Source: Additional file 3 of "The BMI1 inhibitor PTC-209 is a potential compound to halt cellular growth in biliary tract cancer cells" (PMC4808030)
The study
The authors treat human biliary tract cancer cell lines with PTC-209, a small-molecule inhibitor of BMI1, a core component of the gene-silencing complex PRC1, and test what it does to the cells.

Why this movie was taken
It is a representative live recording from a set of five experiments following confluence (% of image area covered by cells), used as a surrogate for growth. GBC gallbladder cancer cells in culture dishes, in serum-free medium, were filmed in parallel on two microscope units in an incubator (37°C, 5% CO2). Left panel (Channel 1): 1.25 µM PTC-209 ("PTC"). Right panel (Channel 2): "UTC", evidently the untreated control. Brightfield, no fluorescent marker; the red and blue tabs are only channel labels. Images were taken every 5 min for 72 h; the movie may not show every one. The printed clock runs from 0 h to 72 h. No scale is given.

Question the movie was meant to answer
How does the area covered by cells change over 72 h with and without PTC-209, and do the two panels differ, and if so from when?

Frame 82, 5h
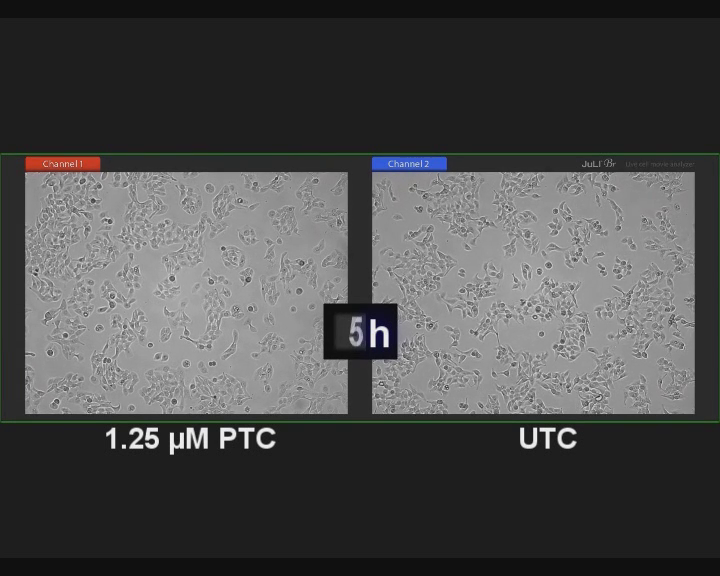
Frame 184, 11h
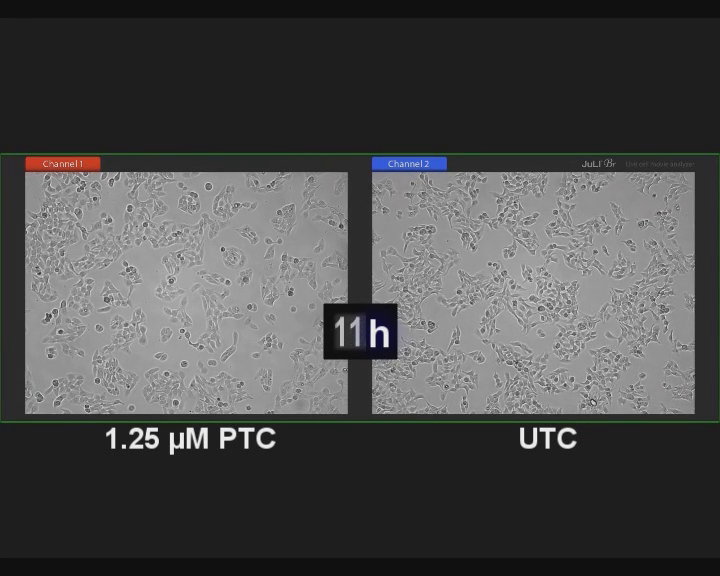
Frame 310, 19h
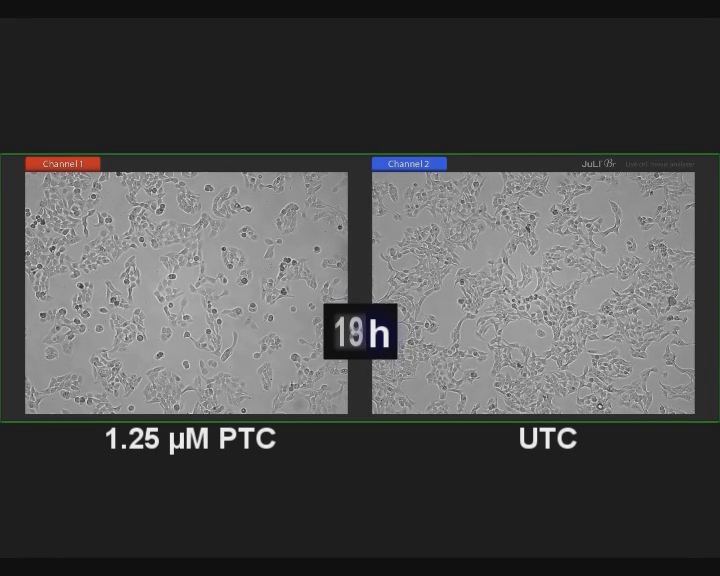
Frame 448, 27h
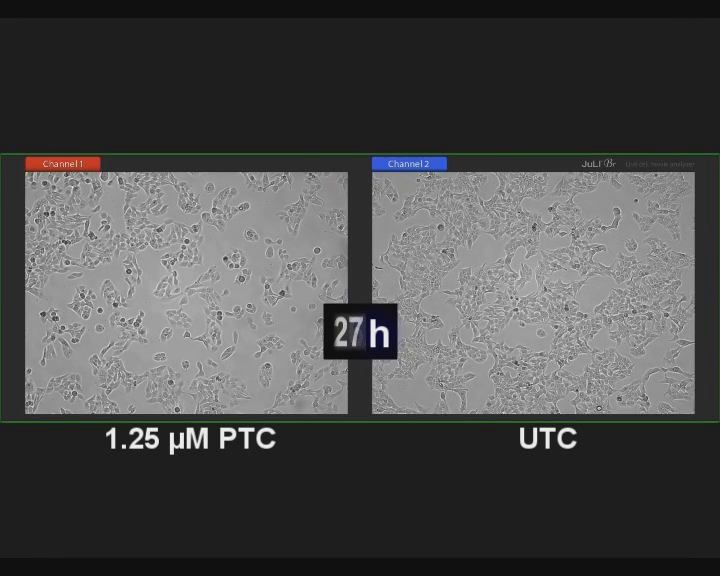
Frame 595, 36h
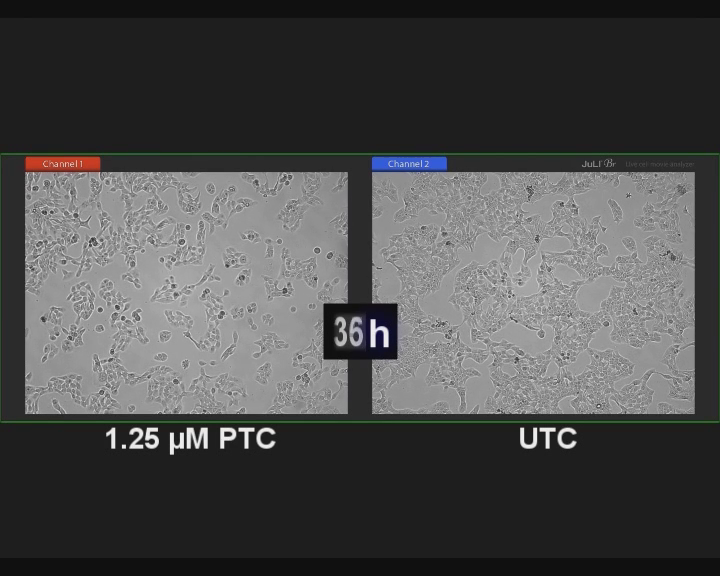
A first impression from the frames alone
Prolonged, recoverable rounding under PTC-209, with a pair completing division after about 7 h. Notes: two adjacent treated cells round together at about 12 h, stay round to just after 19 h, then become about four bodies that flatten. Other rounded chain cells re-spread without clear division. Established: ordinary mitotic rounding in cultured epithelial cells typically lasts around an hour, as other cells in this dish also show. Inference: some cells may be held by the spindle checkpoint and then complete division, while others lose and regain adhesion. Two processes may therefore share one appearance. The joint rounding of the pair suggests sisters or coupled neighbours.

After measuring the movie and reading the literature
One long-rounded pair; most treated cells divide normally
In the PTC-209-treated dish one pair of cells stayed rounded for about seven hours and ended as four lasting flat cells, but none of 22 other treated cells whose division could be timed took three hours to split, so the pair is an exception and its cause is untested.

Does PTC-209 hold cells round for hours and then let them divide? The film shows one pair doing something like this. Two flat neighbours, side by side from the start, rounded in sequence, the upper at about 12.2 h and the lower one to two hours later. They stayed as a compact two-lobed body to 17.3 h, broke into three or four lobes within about 20 minutes, and flattened by 19.1 h. Four bodies remained as one flat island to 71 h. A motile cell that touched them is seen leaving.

Two tests that the interpretation needs are missing or failed. No chromosome or adhesion label exists in this single brightfield channel, so checkpoint hold and poor adhesion cannot be separated. Size calibration did not settle whether the doublet was two whole cells or two daughters: area fits daughters, darkness leans to whole cells. I favour a late, nearly synchronous division of both cells (55%) over an early division of one with daughters resting on the other (40%).

The pair is not typical. From 34 random rounding onsets per panel, 22 treated and 15 control splits could be timed by eye. Median time to two lobes was 0.8 h treated and 0.5 h control; 7 of 22 against none of 15 took over an hour, and none in either panel took three hours. That difference vanishes if control onsets were read 0.2-0.35 h late, which unequal contrast could cause. Cells that never split were not timed, so holds without division remain possible.

I had first thought that the drug slows daughters from spreading. The count does not support it: a daughter was still round three hours later in about 6 of 22 treated and 2-3 of 15 control splits. Longer dark tracks in the treated panel occur at four of five thresholds, but mix mothers, daughters and debris. One other treated cell was round about eight hours, became lobed and spread as one wide body, suggesting slippage or failed division in that cell (inference).

Each condition is one dish on its own microscope, with an untreated rather than vehicle control, so nothing here can be assigned to the drug. The paper uses the film for confluence and concludes G1/S arrest; its stills miss this window, and I found no mention of rounding. Longer mitosis and slippage are known for the related PTC-318 and BMI1 loss. What remains is one real but exceptional pair and one odd cell, a small lead needing a DNA label and replicates.

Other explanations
1) Staggered divisions (about 40% for the pair): upper cell divides at about 13.3-14 h, daughters stay round over the second cell, which divides at 17.5 h. FOR: banded figure at frames 226-238, lobe area equals daughter area, daughters round 3 h or more occur in about 6/22 treated and 2-3/15 control. AGAINST: no third body seen at 15-17 h; darker than known daughter doublets.
2) Spindle-checkpoint hold as cause of a late division (about 25%). FOR: 7/22 treated vs 0/15 control over 1 h; PTC-318 lengthens mitosis (PMC7188281); CCNB2 and GTSE1 up in Fig 3C. AGAINST: 0/22 at 3 h or more; timing difference not robust; no G2/M excess in Fig 3B at 24 h; pHH3 lower at 72 h, not significantly; no marker.
3) Loss of adhesion with four bodies from stacking or fragments (about 5%). AGAINST: four spread bodies to 71 h.
4) Neighbours moved in (<5%): the visitor is seen leaving.
5) Slippage or failed cytokinesis for the cell at (142,332) (about 60% for that one cell). AGAINST: crowded edge could hide a daughter.
6) Dish or optics effect for panel differences: two microscopes, one dish each, unequal contrast and density, medium-only control. Not excluded.

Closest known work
Nearest: PMC7188281 (opened). BMI1 inhibitor PTC-318 or BMI1 knockdown in HAP1: mitosis 31 to 131 min with drug, 34 to 41-53 min with knockdown, with mitotic death and slippage. Same: BMI1-directed treatment, live imaging, longer mitosis and slippage. Differs: other compound and cell, DNA label. Left as new: only single observations under PTC-209 in gallbladder cancer cells, one pair and one cell.
PMC7822878 (opened): PTC596 inhibits microtubule polymerisation, G2/M arrest; other compound.
PMC5697105 (opened): PTC-209 gives G1 arrest and less migration; no live mitosis in passages read.
PMC6757061 (opened): PTC-209 lowers focal-adhesion pathway expression; no rounding in passages read.
PMC10165398 (opened): interphase cells losing adhesion round much like mitotic cells.
PMC7614879 (abstract only): Ras alters re-spreading after mitosis.

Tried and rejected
Drift or splice: shifts 0.1 px or less. Fragments: four bodies stay flat to 71 h. Visitors: the one contact cell leaves. First blob count included the caption area, redone. Size as proof of cell number: ranges overlap. Track length as mitotic duration: mixes histories and fails at the strictest threshold. General mitotic hold in cells that divide: 0/22 at 3 h or more. My first-draft reading, slower daughter re-spreading under drug: counted and not supported (p=0.43-1.0). Modest split delay: significant as scored, lost when control onsets are moved 0.2 h.

